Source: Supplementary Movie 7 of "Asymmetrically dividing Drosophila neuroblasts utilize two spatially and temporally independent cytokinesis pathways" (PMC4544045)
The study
The authors film neuroblasts, the asymmetrically dividing neural stem cells of the fly, in intact brains dissected from third-instar larvae. They ask what the mitotic spindle, cortical polarity and the chromosomal passenger complex (which includes Survivin and Aurora B kinase) each do in placing and closing the cleavage furrow.

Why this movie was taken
It shows a neuroblast in which Aurora B is knocked down by RNAi (neuroblast-specific worniu-Gal4 driver). Green is Sqh::GFP, the Myosin regulatory light chain, used as the cortex marker; white is mCherry::Jupiter, the spindle (microtubule) marker. The caption notes that this cell contains multiple centrosomes. Spinning-disc confocal, one frame every 15 s, 58 frames (about 14 min if none are missing). The caption describes a merged and a Myosin-only panel, but the frames seen show one merged panel. The bar in the frames reads 4 µm (caption: 5 µm); the printed clock is mostly cut off. Neighbouring cells are also labelled. Which side is apical is not marked.

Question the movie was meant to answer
When Aurora B is reduced, where is Myosin on the cortex over time, and what happens to the cell's shape as it attempts division?

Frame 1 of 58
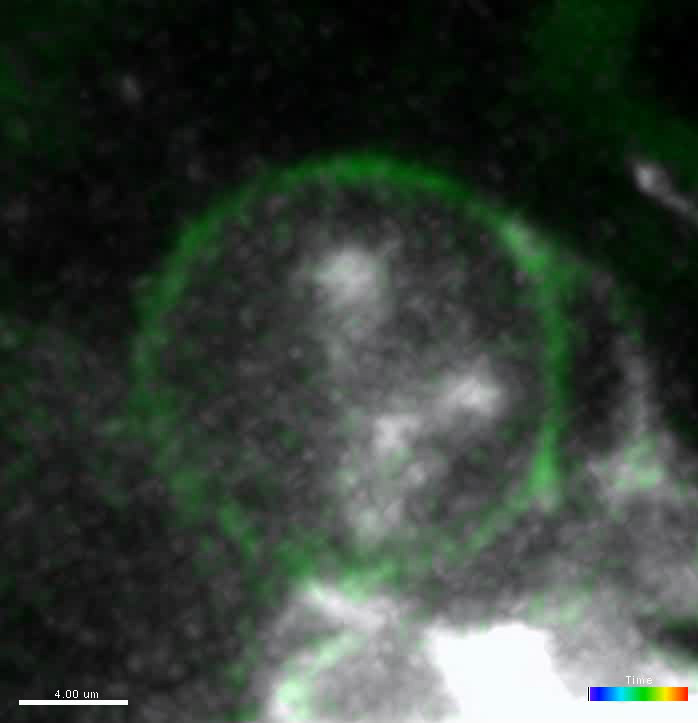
A fly neuroblast normally divides into a large self-renewing neuroblast and a small ganglion mother cell. In wild-type neuroblasts, Myosin covers the cortex as the cell rounds for mitosis. In anaphase it clears from the apical pole first and then the basal one, so it collects in a basally shifted furrow. Polarity cues drive part of this. The spindle supplies the rest, partly through the chromosomal passenger complex, whose kinase Aurora B works at the central spindle to promote furrow assembly and closure. Aurora B also corrects chromosome attachments. With Aurora B depleted, the test is whether Myosin can still redistribute, and whether that reshapes or divides the cell.

The neuroblast is now round, about 15 µm across by the printed bar, and Sqh::GFP lines most of its cortex with no furrow. Myosin looks stronger on the side away from the bright neighbours and patchy on the side facing them, where neighbouring cortex may add signal. Jupiter marks several separate microtubule foci, one apart from a looser group, instead of a clear bipolar spindle, which fits the extra centrosomes. These may come from an earlier failed cytokinesis. The rounding and microtubule foci suggest mitosis before anaphase, though chromosomes are unlabelled, so the exact stage is uncertain.

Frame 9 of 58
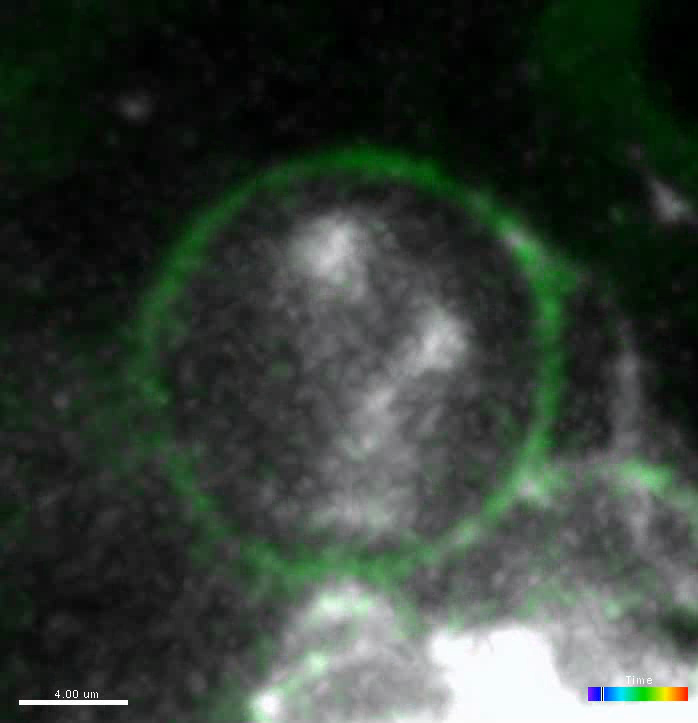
The neuroblast is still in mitosis before any cortical redistribution, while its extra microtubule-organising centres rearrange into a multipolar spindle. Jupiter first marks a bent array running from the focus on one flank through a middle focus to a diffuse one near the bright neighbours. Over about two minutes this array straightens into a band, as the flank focus moves about 2 µm inward and toward the isolated focus opposite the neighbours. That isolated focus shifts about 1 µm closer to the cortex, and no single bipolar spindle forms. Motor-driven sliding and pole clustering, perhaps with astral pulling at the cortex, could produce this slow movement, but neither motors nor centrosomes are labelled.

Sqh::GFP still surrounds the round cell, without polar clearing or an equatorial band. The side opposite the neighbours stays at least one and a half times as bright as the dimmest flank, so the unevenness seen at first persists and may be a real bias. Apical Myosin enrichment at metaphase has been reported in normal neuroblasts (PMC8641948), so this pattern does not yet reveal an Aurora B defect, and it hints that the brighter side is apical.

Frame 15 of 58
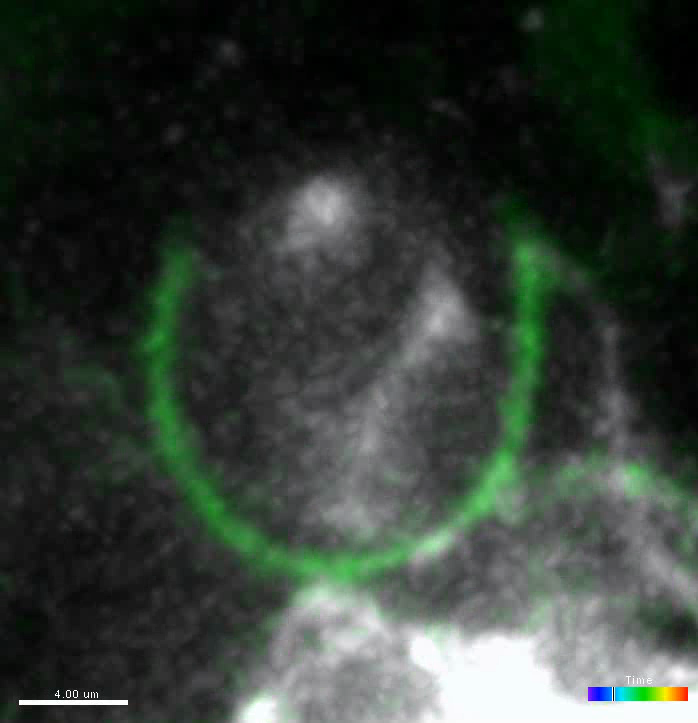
The neuroblast has started the anaphase redistribution of its cortex: Myosin leaves one pole, so this first asymmetric step does not need normal Aurora B levels, though the RNAi may leave some kinase. Sqh::GFP fades at the pole nearest the isolated microtubule focus, opposite the bright neighbours. It then opens a gap that widens down both flanks within about a minute, while the rest of the cortex keeps or gains signal. By analogy with wild type, the cleared pole is probably apical and the Myosin-rich one basal. Polarity cues, released as Cdk1 activity falls, probably drive this. The stronger flanks fit cortical flow away from the pole, but local loss plus new recruitment could look the same.

The cell narrows slightly and its flanks straighten, while the isolated focus moves outward toward the cleared pole, as expected if that cortex has softened and begun to expand. The other microtubule array stays a slanted band, and no furrow has formed.

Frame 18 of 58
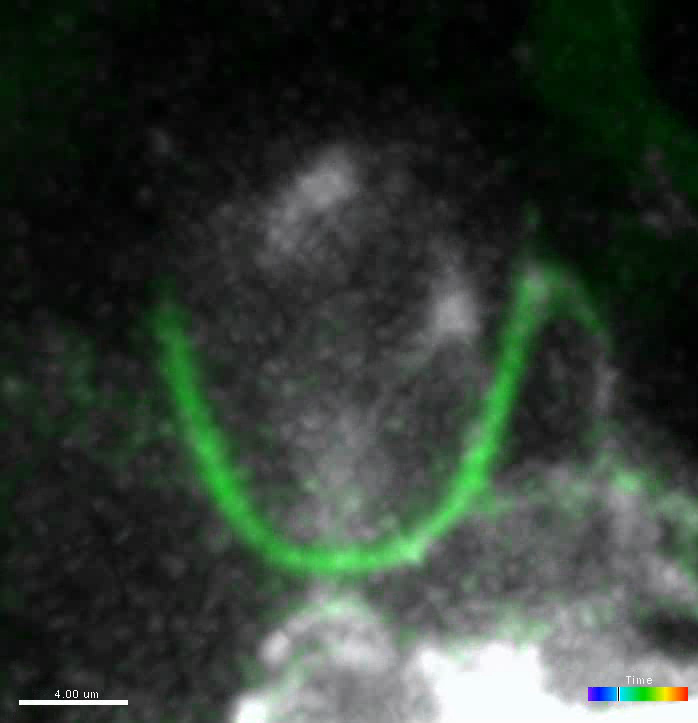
The neuroblast now contracts its basal side as a whole instead of pinching at a ring. Over 45 s the Myosin-free apical region widens as both edges of the Sqh::GFP cup retreat basally, and the cup brightens and thins. Its flanks draw inward, narrowing the basal half from roughly 13 to 10 µm, while the basal pole itself stays in place. Faint Jupiter haze reaches farther apically, suggesting that contraction pushes cytoplasm into the softened pole, though that membrane is unlabelled.

Myosin stays continuous across the presumed basal pole and gains about a third in strength there. In wild type this pole clears about a minute after the apical one (PMC5680339). More than a minute has now passed since the apical signal was lost, so basal clearing already looks late. Basal Myosin build-up and delayed clearing are known when Aurora B or centralspindlin is removed (PMC5680339), so this is the first sign that fits weak midzone signalling.

The slanted microtubule band also breaks up, leaving a compact focus on one flank and a diffuse basal patch, while the isolated apical focus elongates and moves outward. No compact central spindle is visible in this plane. Reduced Aurora B could explain this, but so could the multipolar geometry or loss of focus.

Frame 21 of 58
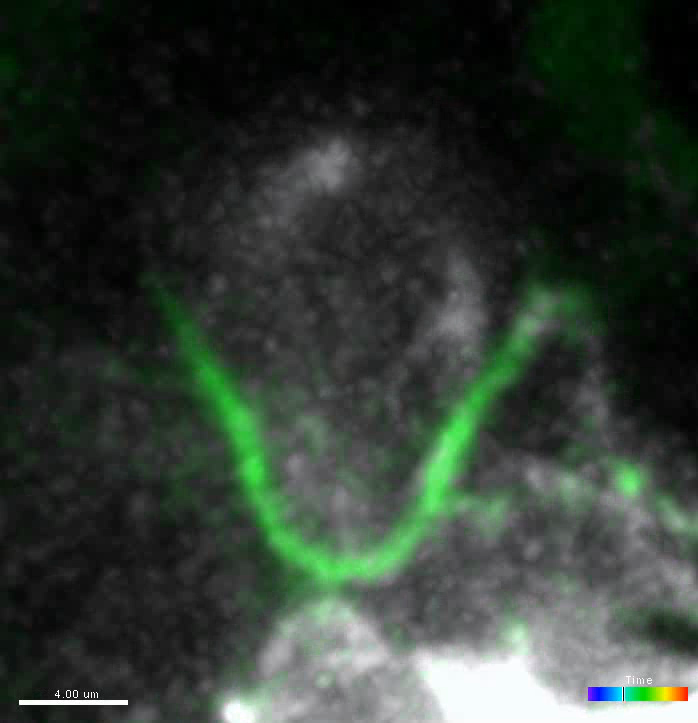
The Myosin-rich basal cortex is now squeezing mainly from its sides, turning the basal half of the neuroblast from a round cup into a funnel. Over 45 s the flanks close in at a steady pace, from roughly 9 to 7 µm apart at mid-cup, while the basal pole holds its position and the cup's apical edges stop retreating and stay wide apart. The flanks therefore first straighten and then begin to bend inward, the first hint of a furrow on a cortex that until now contracted broadly.

Sqh::GFP is brightest at these bends but still runs unbroken around the basal pole. Basal clearing has still not occurred, so tension there probably resists expansion and cytoplasm is pushed apically, where the Jupiter haze fills a broad dome.

The flank focus grows diffuse and the basal patch fades, with no compact central spindle in this plane. Cortical cues may thus be guiding the constriction, although residual Aurora B or out-of-focus microtubules could contribute.

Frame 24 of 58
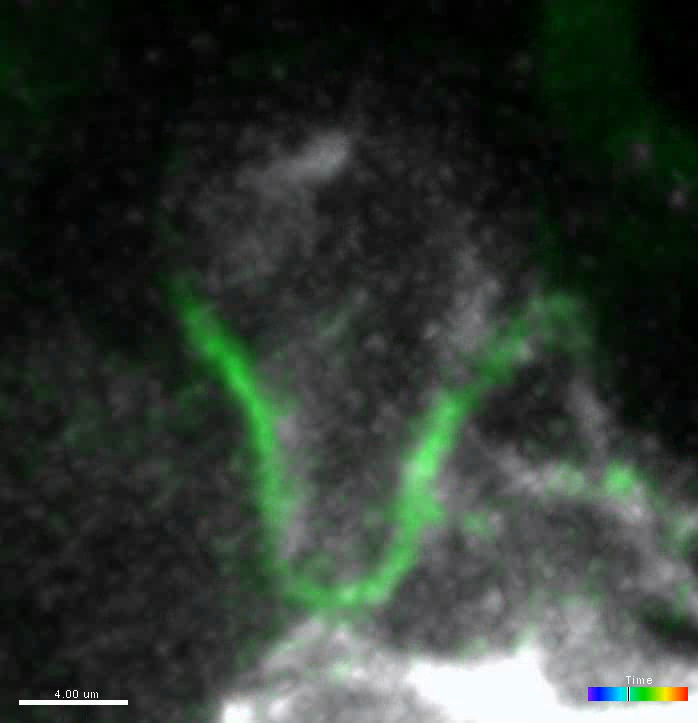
The neuroblast's basal pole begins to give way as the flanks keep contracting, so the funnel becomes a longer, narrower basal bulge. The flanks close from about 7 to 5.5 µm apart at mid-cup, but hardly at all nearer the basal pole, which leaves a nearly parallel-sided neck with only a gentle inward bend above it. The basal pole moves outward by nearly 1 µm, mostly in the last 30 s, and flattens, and the neighbour's edge shifts with it.

Sqh::GFP loses about a third of its strength at that pole and becomes patchier, while staying stronger on the flanks. The basal relaxation missing earlier is thus starting about two and three-quarter minutes after the apical fading began. The wild-type interval is about one minute, and neuroblasts without a spindle take almost three (PMC5680339), so spindle signalling to the cortex is probably weak here. Squeezed cytoplasm may now push the softened pole out. Myosin remains spread along the flanks instead of concentrating into a tight ring.

Jupiter now lines the inside of both flanks while the middle of the neck empties, although neighbours overlap one side. Such microtubules lie close enough to signal to the cortex, but they have not gathered into a compact central spindle in this plane.

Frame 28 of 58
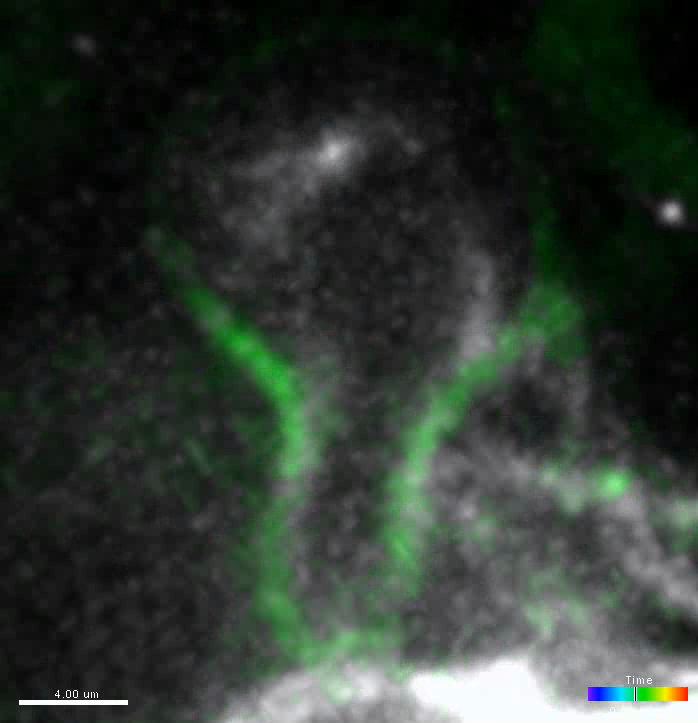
The basal pole is now relaxing clearly, which supports the late basal release suspected earlier. Over the minute it moves outward by about 1.6 µm and broadens, while its Sqh::GFP becomes faint and patchy. The flanks close only from about 5.5 to 4.4 µm at the narrowest level, more slowly than before. A shallow waist therefore appears between the swollen apical domain and a small basal bulge: the neuroblast is approaching the unequal shape of a normal division, but with a long, open neck.

Squeezed cytoplasm probably inflates the softened basal pole, easing the pressure against the waist. Myosin still spreads along several micrometres of flank, and both flanks dim in the neck, the neighbour-facing one more at the waist, instead of sharpening into a ring. At the same time a thin Myosin rim starts to appear around the apical dome, so some Myosin may be leaving the furrow region for the pole. Weak midzone signalling through Aurora B could explain the poor focusing, though some dimming may be focus drift.

The apical focus now sends fibres to both sides like an aster. Jupiter still lines both walls of the neck, so microtubules are present near the furrow, but no compact central spindle bridges the neck in this plane.

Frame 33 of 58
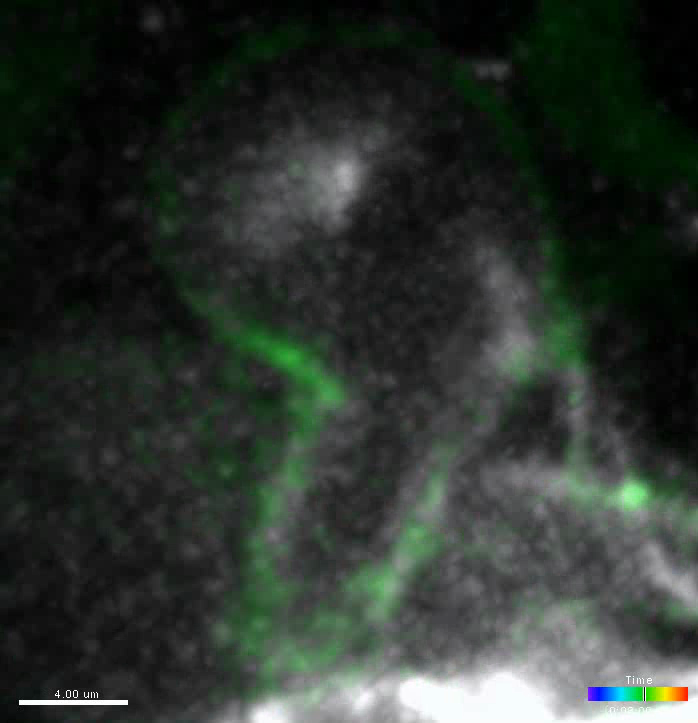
The furrow becomes one-sided and stops closing the neck. On the flank away from the labelled neighbours, Sqh::GFP gathers at a bend that sharpens and moves inward by about 1.5 µm, fastest early and then more slowly. The opposite flank dims, straightens and shifts outward by nearly 1 µm, so the neck tilts instead of narrowing: its tightest gap dips to about 4 µm and then returns to about 4.7 µm. Unequal contractility probably lets the stronger side pull or push its slack partner along. The neighbours' resistance or a change of focus may add to this.

Myosin also strengthens as a thin rim around the apical dome, nearly doubling before it levels off. In normal neuroblasts, Myosin flows out of the ring at mid-constriction and coats both poles for about three minutes (PMC5569077). The rim here has the timing of that efflux, so the cell is probably keeping the normal schedule although its furrow lags behind, and Myosin may be draining from a furrow that is still open. The basal pole stays faint and diffuse.

Jupiter fibres line both walls of the neck but are weak at the sharp bend, so the strongest microtubules in this plane do not mark where Myosin focuses. The apical aster becomes rounder and more diffuse, and no compact central spindle is visible.

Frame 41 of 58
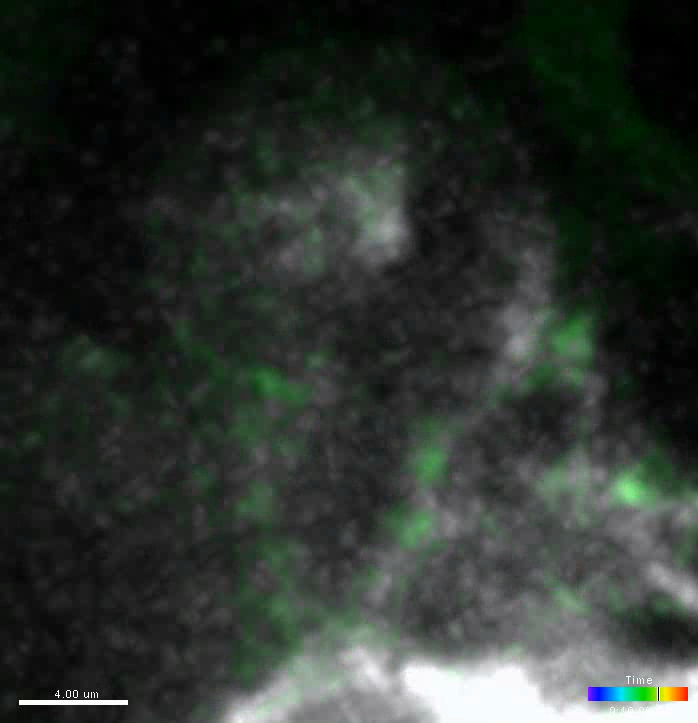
The furrow is now losing its contractile grip, and the neck reopens instead of closing. The sharp bend holds for about 45 s, then blunts and slips outward by more than 1 µm as its Sqh::GFP fades and fragments. On the neighbour-facing flank, Myosin gathers into short patches and moves inward by about 0.5 µm, so the narrowest gap grows slightly, from about 4.7 to just over 5 µm. Myosin strength thus swaps sides without forming a continuous ring.

The apical rim blurs as a speckled Sqh::GFP haze appears inside the dome, and the apical pole draws back by nearly 1 µm. This suggests Myosin is coming off the cortex, although a tilted view of the dome's surface could look similar. In normal divisions Myosin leaves the cortex about three minutes after its outflow begins (PMC5569077), and roughly that time has passed. The furrow may therefore be losing Myosin on the normal schedule of mitotic exit, before an inadequately focused ring could close. Low Aurora B would explain the poor focusing more directly than the loss itself.

The adjacent labelled tissue changes outline and now obscures the basal pole. The apical aster moves roughly 2.5 µm inward, its fibres fanning mostly to one side, and Jupiter stays concentrated by the neighbour-facing shoulder. No microtubule bundle spans the neck in this plane.

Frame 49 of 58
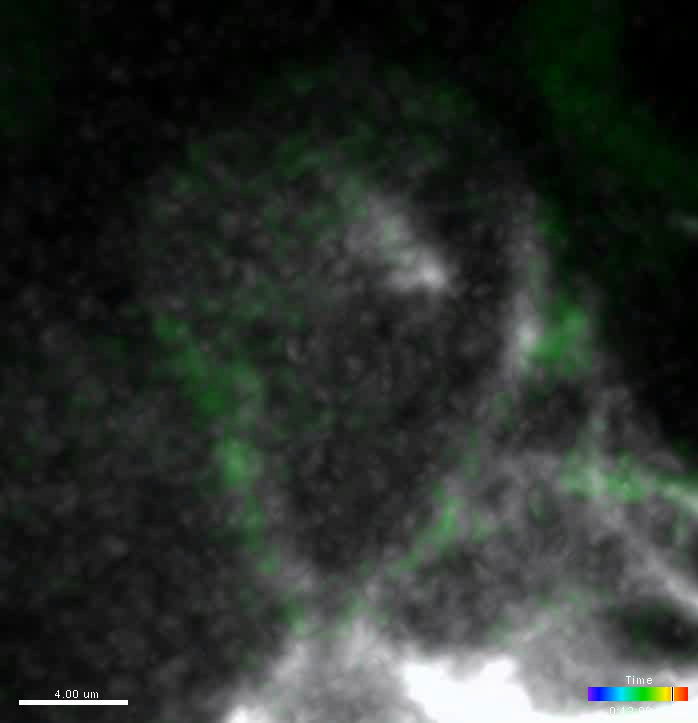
The furrow is now regressing, and the neuroblast is becoming one tapered compartment instead of two daughters. Over two minutes the former waist widens from about 6.5 to nearly 9 µm at mid-neck, as both flanks move outward. The apical pole meanwhile draws back by a further 0.7 µm or so, so the swollen dome shrinks while the neck fills, as expected if cytoplasm flows back through the opening. No separate basal bulge remains visible, only a tip narrowing toward the bright neighbours, although their signal obscures its end.

The flank away from the neighbours briefly sharpens its bend again, then straightens into a sloping wall. Sqh::GFP persists there and in patches opposite, so Myosin is still on the cortex; what seems missing is a stable, closed ring. The haze inside the dome stops short of a large Myosin-poor zone reaching toward the neck. This could be a re-forming nucleus, but Jupiter does not outline it. With weak contraction and an open neck, cortical tension and cytoplasmic pressure probably round the cell back out. Low Aurora B could explain this failure, though multipolar microtubules may contribute.

The apical aster condenses from a broad fan into an oblique streak, its bright tip moving about 2.2 µm basally toward the neighbour-facing flank. Jupiter still lines that shoulder, without a bundle across the opening. Regression would leave this cell with its extra centrosomes, consistent with an earlier failed division.

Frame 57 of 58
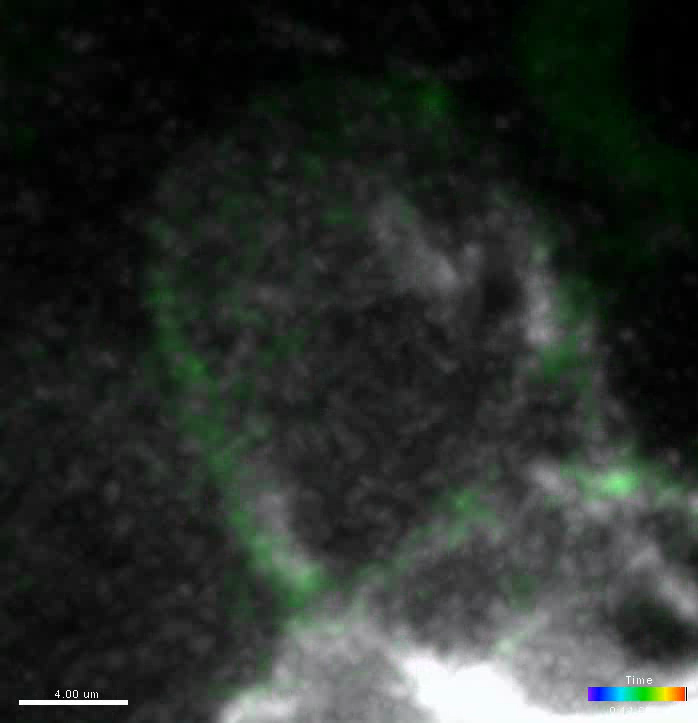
The neuroblast has largely undone its furrow and ends the interval as one open, pear-shaped compartment, so this attempt at division appears to fail. Over two minutes the bend on the flank away from the neighbours flattens into a smooth slope, mostly in the first minute. The mid-neck widens from about 9 to 10.5 µm, while the basal end stays tapered against the neighbours, which may limit full rounding. The apical pole settles about 2 µm short of its furthest extension, so the earlier apical expansion is being reversed along with the furrow.

Sqh::GFP now spreads thinly along the far flank from the apical shoulder to the tip, with weaker patches opposite, and a thin rim is visible again around the apical dome. Myosin is therefore back around most of the cortex but no longer focused, so tension is probably too even to hold an indentation.

The apical Jupiter streak dims by about a third, while microtubules persist at the neighbour-facing shoulder and strengthen along the opposite flank near the tip. They may be reorganising for interphase. Overall, Myosin polarised and reshaped the cell, but closure failed. That fits an Aurora B requirement, though extra centrosomes and residual kinase complicate the reading, and a connection outside this plane cannot be excluded.

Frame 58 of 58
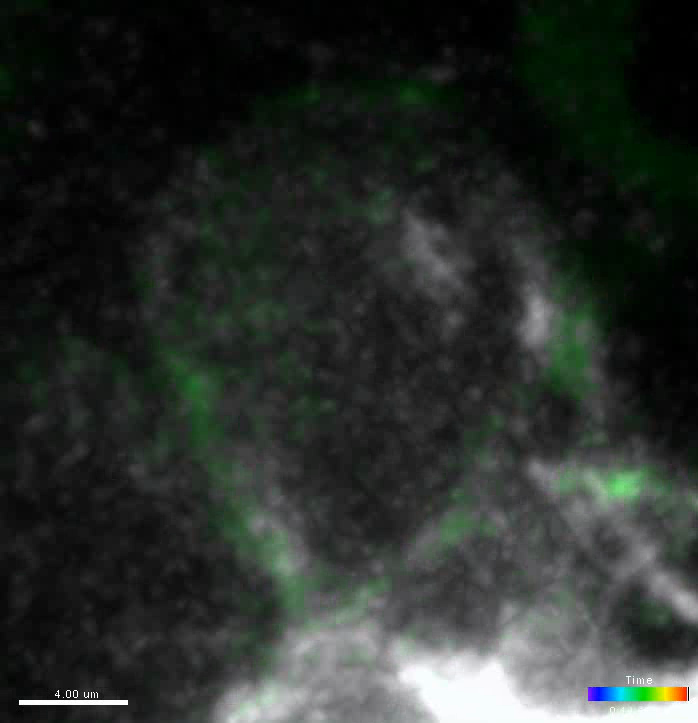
The neuroblast does not visibly change in this last 15 s: it stays one open, pear-shaped compartment, with no new indentation and no sign that the furrow is re-forming. Sqh::GFP still lies thinly along the flank away from the neighbours, around the apical dome and in patches on the neighbour-facing side, where some signal may belong to the adjoining cells. Its small shifts in brightness are no larger than the flicker between frames. Myosin is therefore still bound to the cortex but not gathered into a ring, so the cortex probably lacks the local tension difference needed to start constricting again.

Jupiter remains at the neighbour-facing shoulder and, more diffusely, along the opposite flank near the tip. The apical streak is still distinct but has not recovered its earlier brightness, so its dimming probably reflects fewer microtubules at that focus, although a lasting focus shift could also dim it. A single still interval cannot show whether the failure is permanent, and with no nuclear marker, return to interphase remains a guess.

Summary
A dividing neuroblast places its furrow by moving Myosin tension around the cortex. Polarity cues clear the apical pole first, and spindle signals, including Aurora B, normally help clear the basal pole and focus and close the furrow. Here, the Aurora B-depleted cell begins round (0:00), with Myosin around most of its cortex, strongest on the presumed apical side, and several microtubule foci that never form one bipolar spindle. From about 2:30 to 3:00 Myosin leaves the apical pole, and by 4:15 it forms a bright basal cup. The cup's flanks contract while the apical side expands. The basal pole relaxes late, from about 5:15, leaving a large apical domain, a small basal bulge and an open neck (6:45). The neck is never much narrower than 4 µm (about 7:00). Microtubules line its walls but do not gather into a central bundle as in the control movie. Myosin returns to the apical dome and focuses on one flank (8:00), then fades from the furrow as the neck reopens (10:00). By 14:15 the apical expansion has partly reversed and the cell is one pear-shaped compartment, so cortical polarisation started division but did not finish it, at least in this plane.

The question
The movie answers it clearly for this cell, but only partly for Aurora B's role. Myosin surrounds the mitotic cell (frames 1–10), clears apically (11–13), fills a basal cup (15–21), and remains on the flanks as the basal pole dims (22–28). It then becomes one-sided and patchy while coating the apical dome (28–41) and ends thin and unfocused (58). The cell goes from round to cup, funnel and unequal necked shape, then regresses to a pear (41–58). Thus Myosin can polarise and begin furrowing, but closure fails. This supports an Aurora B requirement. Residual kinase, extra centrosomes and one plane prevent a firm conclusion from this cell alone, even though the control movie closes its furrow.

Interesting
First, basal fading starts about two and three-quarter minutes after apical fading. The interval is about one minute in wild type and almost three without a spindle, and Aurora B knockdown is reported to delay basal clearing (PMC5680339). I am fairly sure of the delay, less of its cause in this multipolar cell. Compare Aurora B RNAi cells without extra centrosomes with multipolar cells that have normal Aurora B.

Second, Myosin coats the apical dome from about 6:00 and fades from the furrow within about four minutes, close to the normal outflow and loss of cortical Myosin (PMC5569077). The furrow may fail because it runs out of time, while Myosin strength swaps flanks. The timing is moderately sure, the cause is a guess, and focus drift could mimic part of it. Film whole volumes with anillin and a nuclear envelope marker, and test whether delaying mitotic exit lets the neck close.

Third, the isolated aster faces the pole that clears, then moves inward as the neck reopens. Polarity may capture this centrosome, or the aster may bias clearing. However, the movie of a colcemid-treated cell without a spindle also shows one-sided clearing, so an aster is not essential. The movement is fairly clear; the link is a guess. Mark Pins or Bazooka with a centrosome protein, then ablate the aster before anaphase.

